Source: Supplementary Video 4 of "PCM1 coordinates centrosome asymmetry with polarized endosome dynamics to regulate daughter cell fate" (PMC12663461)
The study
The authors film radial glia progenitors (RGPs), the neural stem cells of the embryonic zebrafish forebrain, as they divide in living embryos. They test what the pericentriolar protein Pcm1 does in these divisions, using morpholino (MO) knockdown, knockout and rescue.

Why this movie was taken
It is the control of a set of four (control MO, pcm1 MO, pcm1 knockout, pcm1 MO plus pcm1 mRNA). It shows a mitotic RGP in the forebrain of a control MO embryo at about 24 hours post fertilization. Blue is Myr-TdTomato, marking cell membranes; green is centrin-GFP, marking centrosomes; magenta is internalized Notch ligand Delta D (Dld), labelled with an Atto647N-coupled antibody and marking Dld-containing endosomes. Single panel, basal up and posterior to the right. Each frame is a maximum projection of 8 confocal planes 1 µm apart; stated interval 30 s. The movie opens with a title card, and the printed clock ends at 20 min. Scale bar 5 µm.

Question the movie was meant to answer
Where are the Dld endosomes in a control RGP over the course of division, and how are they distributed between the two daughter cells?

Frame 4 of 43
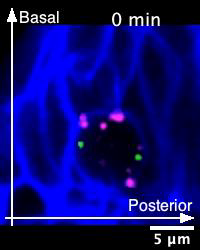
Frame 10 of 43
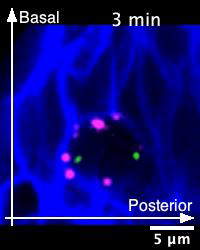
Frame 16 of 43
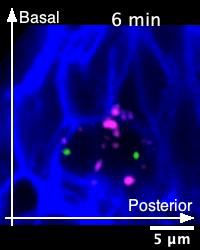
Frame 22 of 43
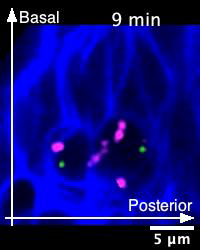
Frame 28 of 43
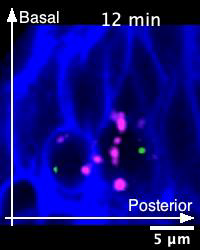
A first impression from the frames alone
Dld endosomes become posterior-biased as the spindle lengthens, before the furrow pinches. Seen: as the centrosomes start to separate (about 4 to 6 min), the anterior-leaning endosomes disappear, the large basal endosome crosses the spindle midpoint, and puncta move into the interpolar space. Myr-TdTomato shows pinching only from about 7 min, and the furrow then closes with most signal on the posterior side. Known: an asymmetric central spindle can bias signalling endosomes in other dividing precursors. Inference: the decisive sorting happens on anaphase microtubules, and the furrow only cuts a distribution that is already unequal. The partition also forms slightly nearer the anterior pole, so its position could add to the bias.

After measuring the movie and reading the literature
Notch-ligand vesicles shift posterior before one cell pinches
In this one dividing fish brain stem cell, the Notch-ligand vesicles between the spindle poles become mostly posterior as the spindle starts to lengthen, about 1.5 minutes before the cell visibly pinches, but that order was seen clearly in only one of four Pcm1-containing cells and the movement itself is already the authors' result.

The test that the mechanism needs, microtubule and chromosome markers with 3D tracking in many aligned cells, cannot be run on these movies. What follows concerns timing only.

The control progenitor passes most of its Delta D endosomes to its posterior daughter. The first reader claimed that the bias appears as the spindle lengthens, before the membrane pinches. In this one cell the timing holds. Pole distance is flat until frame 11 and rises from frame 12. The membrane first indents near frame 16 and clearly pinches at 17. Between the poles the posterior share goes from 0.35 (frames 4-11) to 0.81 (frames 13-16), at any threshold and nearly so without the suspicious apical spot. Metaphase-like fluctuation rarely gives this, though frames of one cell are not independent. The partition forms nearer the anterior pole and adds to the bias.

The account of how it happens holds less well. Anterior spots do not vanish: they drop out at frame 13, when the whole-field share jumps, and return at frames 15 and 18-22 with up to 41% of the signal. They lie at or outside the dark interior, so they may be leaving the projected slab or belong to a neighbour. The large basal endosome hovers on the midpoint and goes well posterior only during furrowing.

Other cells forbid a rule. A switch from anterior to posterior is seen in 2 of 4 Pcm1-competent movies (4 and 1), and clearly before narrowing in 1 of 4. In Video 1 the switch comes at frame 27, but a coarse waist measure had already fallen at 26. Video 7 is posterior before elongation and becomes less so at the furrow. Video 2, judged by eye, shows no posterior switch. Neither Pcm1-deficient movie (0 of 2) switches to posterior. All are single example cells.

The source paper reports the main event, citing this movie: endosomes converge on the central zone, then move posteriorly. Fixed anaphase cells in Supplementary Fig. 7 show the gathering. Its control kymograph, timed from the first furrow, is clearest posterior 2-3 minutes later (by eye), which speaks against making the early switch general. Studies of Sara endosomes in zebrafish spinal cord and fly precursors show microtubule-based sorting at the central spindle; here that is an analogy.

I conclude that the shift before the pinch is real in this cell, exaggerated by intermittent anterior spots, and untested in cause. What remains beyond the paper is a finer time order in one cell.

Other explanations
1. Projection or neighbour effect: anterior-pole spots leave the 8-plane slab or belong to a neighbour. For: one-frame jump, total down by a third, spots return at f15 and f18-22 at or outside the interior. Against: the share between the poles still shifts. About 20% as main cause; very likely inflates the whole-field number.
2. Furrow placement alone. For: partition offset anteriorly and a plane at -0.1 raises the share. Against: shift relative to the spindle midpoint precedes the pinch. About 5% as sole cause; contributes.
3. Jitter of a few large endosomes near the midpoint. For: 3-6 bright objects, most close to the midpoint. Against: chance tests in a check, and the share stays at 0.67 or more from f13 where both poles are found. About 10%.
4. Side already set in metaphase: not here or in Video 1, but true in Video 7 (about 0.5-0.7 before elongation, 0.74-0.86 during it, then down to 0.57-0.69 as the furrow forms) and on the anterior side in Video 6.

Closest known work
Nearest: PMC12663461 (opened, the source): same cell type and movie, gathering at the centre and then posterior movement at anaphase. Left over: only the finer order relative to the visible pinch in one cell, and the furrow offset.
PMC11006876 (opened at passages): zebrafish spinal cord precursors, Sara endosomes; microtubule and endosome asymmetry rise in anaphase and peak 75 s after the furrow appears, in one of two cell pools. Different tissue and marker; microtubules seen.
PMC5467175 (opened at passages): fly sensory organ precursors; Sara endosomes gather at the central spindle from late metaphase and leave to pIIa before abscission; microtubule density gives the bias.
Source reference 12 (Zhao et al. Sci Adv 2021) is the direct predecessor; searches did not return it and it was not read.

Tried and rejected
Videos 5 and 7 were first measured with a box that clipped the basal edge; rerun in a check. Centrosome picks in Video 5 before f25 and in Video 7 at f16 and f35 are unreliable. Video 2: automatic outlining failed (neighbours also labelled, width equals the box), so its numbers are discarded; by eye its Dld stays central to anterior and no posterior switch is seen. It was chosen by the authors as a symmetric-Pcm1 cell, so it is not an unbiased test. Video 1 has no centrosome marker, so cell outline was used. Video 3 could not be opened after the limit of five; Videos 8-10 have no Dld label. Two-dimensional projections cannot assign the anterior-pole spots to this cell or a neighbour.

